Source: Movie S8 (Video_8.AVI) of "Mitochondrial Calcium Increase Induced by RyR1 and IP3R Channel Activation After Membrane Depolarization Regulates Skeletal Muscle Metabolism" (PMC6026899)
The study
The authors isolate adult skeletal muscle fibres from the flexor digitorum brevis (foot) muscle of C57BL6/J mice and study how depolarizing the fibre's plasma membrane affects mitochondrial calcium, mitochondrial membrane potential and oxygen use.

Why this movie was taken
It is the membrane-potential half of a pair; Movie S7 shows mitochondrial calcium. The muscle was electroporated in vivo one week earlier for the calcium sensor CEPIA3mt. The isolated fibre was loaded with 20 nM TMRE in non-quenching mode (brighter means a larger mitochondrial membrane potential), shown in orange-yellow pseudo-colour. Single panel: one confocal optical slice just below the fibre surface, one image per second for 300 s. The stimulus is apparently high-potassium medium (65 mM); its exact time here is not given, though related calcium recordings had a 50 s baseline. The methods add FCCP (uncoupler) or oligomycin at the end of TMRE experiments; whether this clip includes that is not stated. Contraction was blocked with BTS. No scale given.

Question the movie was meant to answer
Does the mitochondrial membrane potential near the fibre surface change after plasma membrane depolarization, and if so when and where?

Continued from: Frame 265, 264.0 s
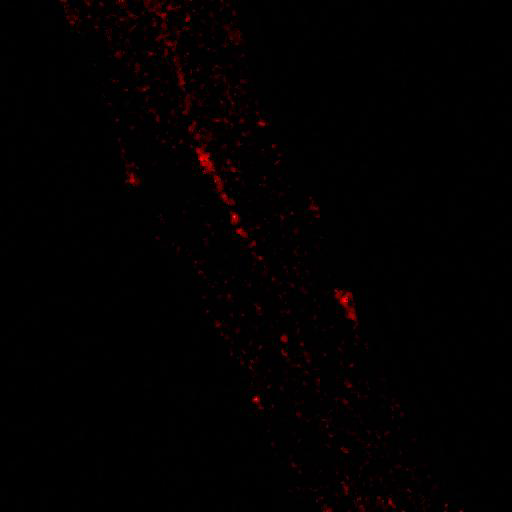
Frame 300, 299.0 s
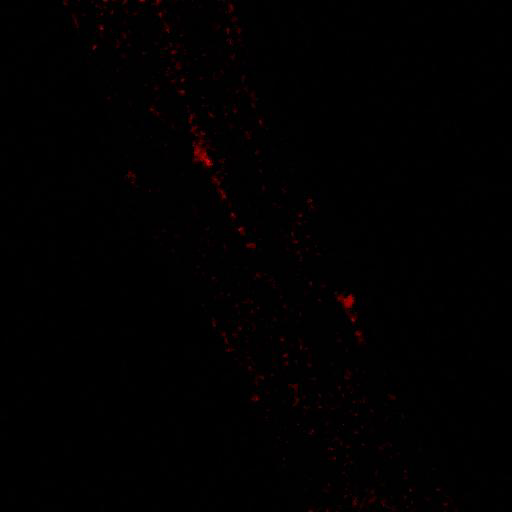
The mitochondria complete the second TMRE loss and then level off. The network between the myofibrils falls until about 270 s, reaches its lowest level near 276 s and stays flat there to 299 s, at roughly 3% of the resting signal. The step from 260 to 270 s, not a slow decline hidden by flicker, took most of the remaining dye.

The cluster below the dome and the column's dense segment keep their places but dim by about a third over these 35 s, and the cluster on the opposite edge fades steadily to the level of the network. Their signal is thus not purely fixed autofluorescence; part is probably dye still leaving, with some bleaching possible. CEPIA3mt in the paired calcium movie also ends far below its resting level, as expected if mitochondria can no longer hold calcium, although matrix acidification would dim it too.

Overall, TMRE first moves from mitochondria into cytosol from about 44 s, which indicates a modest mitochondrial depolarization as calcium rises. A slow proportional loss from about 87 s is mostly what sarcolemmal depolarization would produce. Two abrupt, edge-to-centre losses at 226 and 260 s then fit uncoupling from the bath. No solution change is marked, so the drugs remain inferred.

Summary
Respiratory-chain proton pumping makes the mitochondrial matrix negative, so TMRE collects there. Its level also depends on how negative the sarcolemma keeps the cytosol. For about 40 s the columns, the network between myofibrils and the subsarcolemmal pools held their dye. From about 44 s TMRE moved into mitochondria-poor places, the spaces between columns, the mid-fibre band and a dome at the fibre edge, while the fibre's total hardly changed. The column-to-gap ratio fell from about 3.5 to 2.1 by 114 s. This indicates a modest mitochondrial depolarization, beginning at about the time CEPIA3mt starts to rise in the paired calcium movie of the same fibre. From about 87 s the whole fibre lost dye at nearly 1% per second with little further change in ratio, as slow exit across a depolarized sarcolemma predicts.

From 226 s TMRE collapsed by about three quarters within 10 s, edges before centre. A small regain to 259 s was followed by a second inward loss from 260 s, then a floor near 3% of rest. CEPIA3mt falls at both steps, which fits uncoupling from the bath, probably by FCCP if it was added. Single-grain changes between consecutive frames after 228 s are mostly noise.

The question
Yes: the movie supports a fall in mitochondrial potential near the surface, in stages. The first, at about 44 to 100 s, is fibre-wide without a front (0 versus 85 and 114 s). It is seen as dye leaving columns for cytosol; sarcolemmal depolarization alone should lower cytosolic dye, and the CEPIA3mt pattern argues against refocusing. The slow fall from about 87 to 225 s adds little evidence of further mitochondrial depolarization, since matrix and cytosol decline together. The losses at 226 and 260 s start at the exposed edges and reach the centre about 3 s later (226, 228 and 232 s; 260 and 264 s), so they do have a first site, but they may be uncoupler controls.

The stimulus time is unmarked; high potassium near 40 s is inferred from the calcium movie. One slice near the surface says nothing about the core.

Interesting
The dense pool on the lower edge, opposite the dome, loses TMRE faster than the fibre as a whole: by 190 s it keeps under a third of its signal, against about two fifths for the fibre, and barely stands out. In the calcium movie it is still among the brightest CEPIA3mt sites then, so the mitochondria are present and in focus. Higher calcium load could depolarize them more, with low to moderate confidence, because sensor brightness also reflects expression. Blocking MCU and repeating the paired recording would test it.

The dome is a mitochondria-poor compartment flanked by mitochondrial clusters, with a fainter pocket in the notch opposite. Both fill with TMRE to about 85 to 115 s and then empty, and the dome acquires a clear rim. They could be peripheral nuclei, mitochondria-poor cytoplasm or blebs; confidence in any one is low. Hoechst and a membrane dye would separate them.

The cluster below the dome regains about half its signal between 234 and 254 s, after the first collapse, and it and the column's dense segment still show at 299 s. Residual potential that recaptures released dye is possible (in other FDB fibres, mitochondria beside an FCCP-treated zone gained TMRE [PMC4178183]), as are bound dye and lipofuscin; confidence is low. Imaging unloaded fibres, then loaded fibres given more FCCP plus a respiratory inhibitor, would distinguish them.

